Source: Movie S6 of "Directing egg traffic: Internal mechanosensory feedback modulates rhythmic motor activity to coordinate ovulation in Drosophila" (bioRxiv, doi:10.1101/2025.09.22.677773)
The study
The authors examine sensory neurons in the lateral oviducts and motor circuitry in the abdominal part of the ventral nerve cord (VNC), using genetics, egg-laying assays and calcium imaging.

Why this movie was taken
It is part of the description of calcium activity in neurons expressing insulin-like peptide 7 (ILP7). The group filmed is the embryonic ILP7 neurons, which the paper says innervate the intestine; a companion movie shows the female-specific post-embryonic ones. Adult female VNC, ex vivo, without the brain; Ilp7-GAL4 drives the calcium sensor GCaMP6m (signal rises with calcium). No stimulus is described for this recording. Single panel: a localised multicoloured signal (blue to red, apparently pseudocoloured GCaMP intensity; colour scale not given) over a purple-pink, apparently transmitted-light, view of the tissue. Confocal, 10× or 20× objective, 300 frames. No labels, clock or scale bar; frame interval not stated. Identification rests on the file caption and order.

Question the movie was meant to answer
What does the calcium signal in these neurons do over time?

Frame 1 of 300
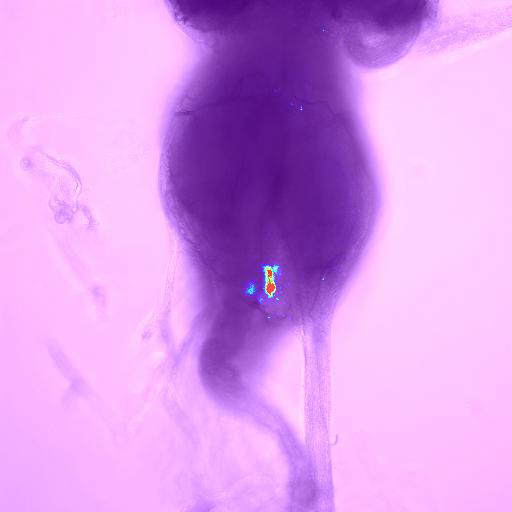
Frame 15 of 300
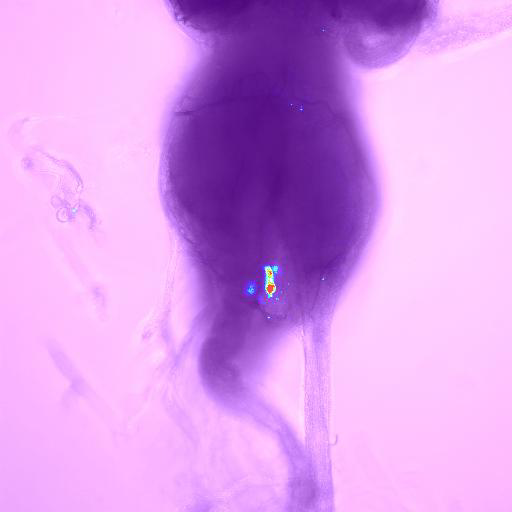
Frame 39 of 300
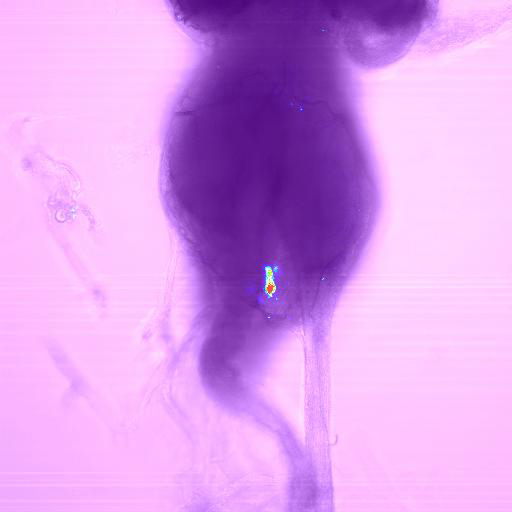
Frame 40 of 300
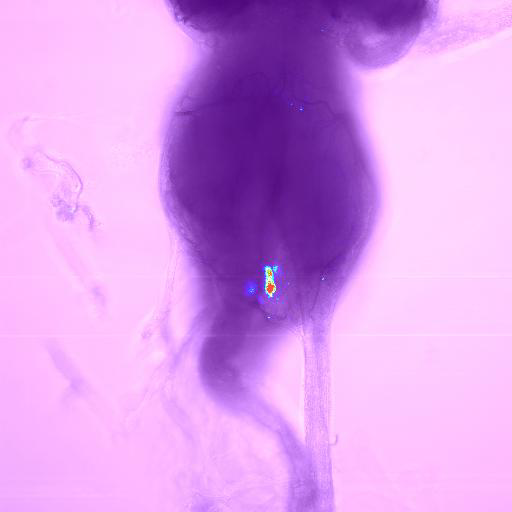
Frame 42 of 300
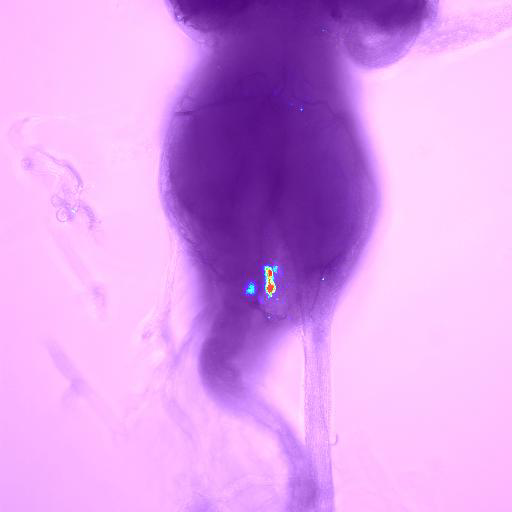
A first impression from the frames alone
Posterior cells change from high calcium with brief dips to discrete bursts with near-silent gaps. Frames: the core is at the top of the display scale through most of the first 60 frames. It has clear lows by 128 and 166, and after about 200 it falls to or below the anterior remnant between bursts (180, 242, 257, 274, 291). Peaks still approach the early level (171, 265). Knowledge: many bursting neurons shift between tonic firing and bursting with changes in depolarising drive or potassium conductance. Inference: loss of tonic drive or a falling resting potential lowers the floor more than the peaks, exposing silent gaps. Bleaching, together with early saturation, could produce part of this.

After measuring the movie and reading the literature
Calcium bursts shorten in two ILP7 neuron signals
In one isolated fly nerve cord, two of two rhythmic calcium signals from insulin-like-peptide-7 neurons slid during the movie from being on almost all the time with brief dips to short bursts separated by long silent gaps; the cause was not tested and may simply be the preparation running down.

No test of cause could be run: no raw traces, red reference or voltage recording exist here. What follows about cause is inference from one preparation.

What is seen is a change of timing. I decoded the false colour into an approximate calcium level. The posterior core starts near the top of the scale with dips of one to four frames and ends with short bursts between eight- to twelve-frame gaps. Gap length rises with time (rho 0.91, 13 gaps), bursts shorten (rho -0.73), and the cycle, about 17 frames, has no trend. A second, unsaturated region left of the midline does the same, gaps 1 to 31 frames and bursts 16 to 4, and slows as well. That is 2 of 2 rhythmic regions. The first reader's observation stands.

The first reader's reason, a floor falling more than the peaks, is not required. From frame 72, 12 of 14 troughs lie within 5 units of one decay to a fixed floor; early dips end before reaching it. This is not decisive: four earlier dips stay higher than predicted, the core is saturated then, tau was chosen afterwards, and late decays are slightly faster.

Bleaching may lower the peaks, but cannot lengthen gaps. Drift is at most 0.1 pixel. Falling drive or excitability in these cells is the best explanation, at about 50%. Whether the two sides share input is less sure: 10 of 15 left onsets fall near core onsets against about 4.8 expected, but only 2 of 4 after frame 150.

It does not repeat. S5 regions stay flat or rise in 7 of 7, and S7 regions show no consistent trend. Neither films embryonic cells in an intact cord, but S5 argues against a general run-down of ILP7 cells.

Figure 6E appears to plot only about frames 204-257; the early phase and the progression are not mentioned. Figure 6H reports one neuron slowing to a stop with egg position unchanged, and other transitions associated with egg movement. Unstimulated traces of cells 5 and 6 sag in Figure 5M, a milder relative of this decline. So Movie S6 suggests, but does not prove, that spontaneous change should be controlled for in Figure 6H. The tonic-bursting-silent sequence is established in model neurons. New is only its appearance, by duty cycle, in these two regions.

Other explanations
(1) Cell-intrinsic change in each cell (potassium conductance, pump, calcium stores) without shared input: 25%; coupling argues against it but is loose, and weak late. (2) True hyperpolarisation lowering the resting floor more than peaks, as first proposed: 10%; not required from frame 72, but early floor is unreadable (saturation, bright anterior column) and late decays are slightly faster. (3) Bleaching plus saturation as whole cause: 5%; may explain part of peak fall 189 to 120 and of onset drive 207 to 146 (flat only after frame 86, rho -0.01), but neither lengthens gaps, and the left region is unsaturated. (4) A tonic cell overlying a bursting one and switching off: 8%; it would explain early brightness, and two-part factorisation does extract such a component, but it cannot make the left region change, nor lengthen gaps after frame 130. (5) Drift or focus: 2%; sharpness falls early, gaps lengthen late.

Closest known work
Nearest opened: the source preprint, 10.1101/2025.09.22.677773: same driver and oscillation, and slowing to a stop in one ILP7 neuron (Fig 6H); left as new is only the falling duty cycle at near-constant core period, in 2 embryonic regions with no stimulus described. PMC3908860 (opened, passages): neuron model in which duty cycle varies across tonic spiking, bursting and silence; same sequence, different system. PMC10444573 (opened, passages): leech interneurons, where raising pump current shortens bursts and gaps together; here they move oppositely. PMC4918770 (opened, passages): larval fly CNS explant with motor patterns up to an hour; nothing on ILP7 in them. PMC10713638 (opened, keyword search only, no match). Castellanos 2013, cited in Fig 5D, was not found in search or opened. PMC4846382, PMC11383233, PMC3628981: abstracts only.

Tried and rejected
Physics and black-rainbow colour scales. NMF of the core depends on saturation and component number. Other tau values: mean residual 13.6 (tau 2), 8.0 (2.5), 2.8 (3) over 18 dips, all positive, driven by early dips. Core gap list in a check mis-pairs starts and ends; replaced by a check. Green-area metric correlates only 0.79 with the decode, but its gaps also lengthen, from none below its cut-off before frame 166 to 10. Circular-shift p in a check ignores the changing rhythm; replaced by jitter and shuffle. S4 auto-segmentation mixed arrows and label with cells. Earlier claims 'group-wide' and 'bleaching ruled out by flat drive' withdrawn.

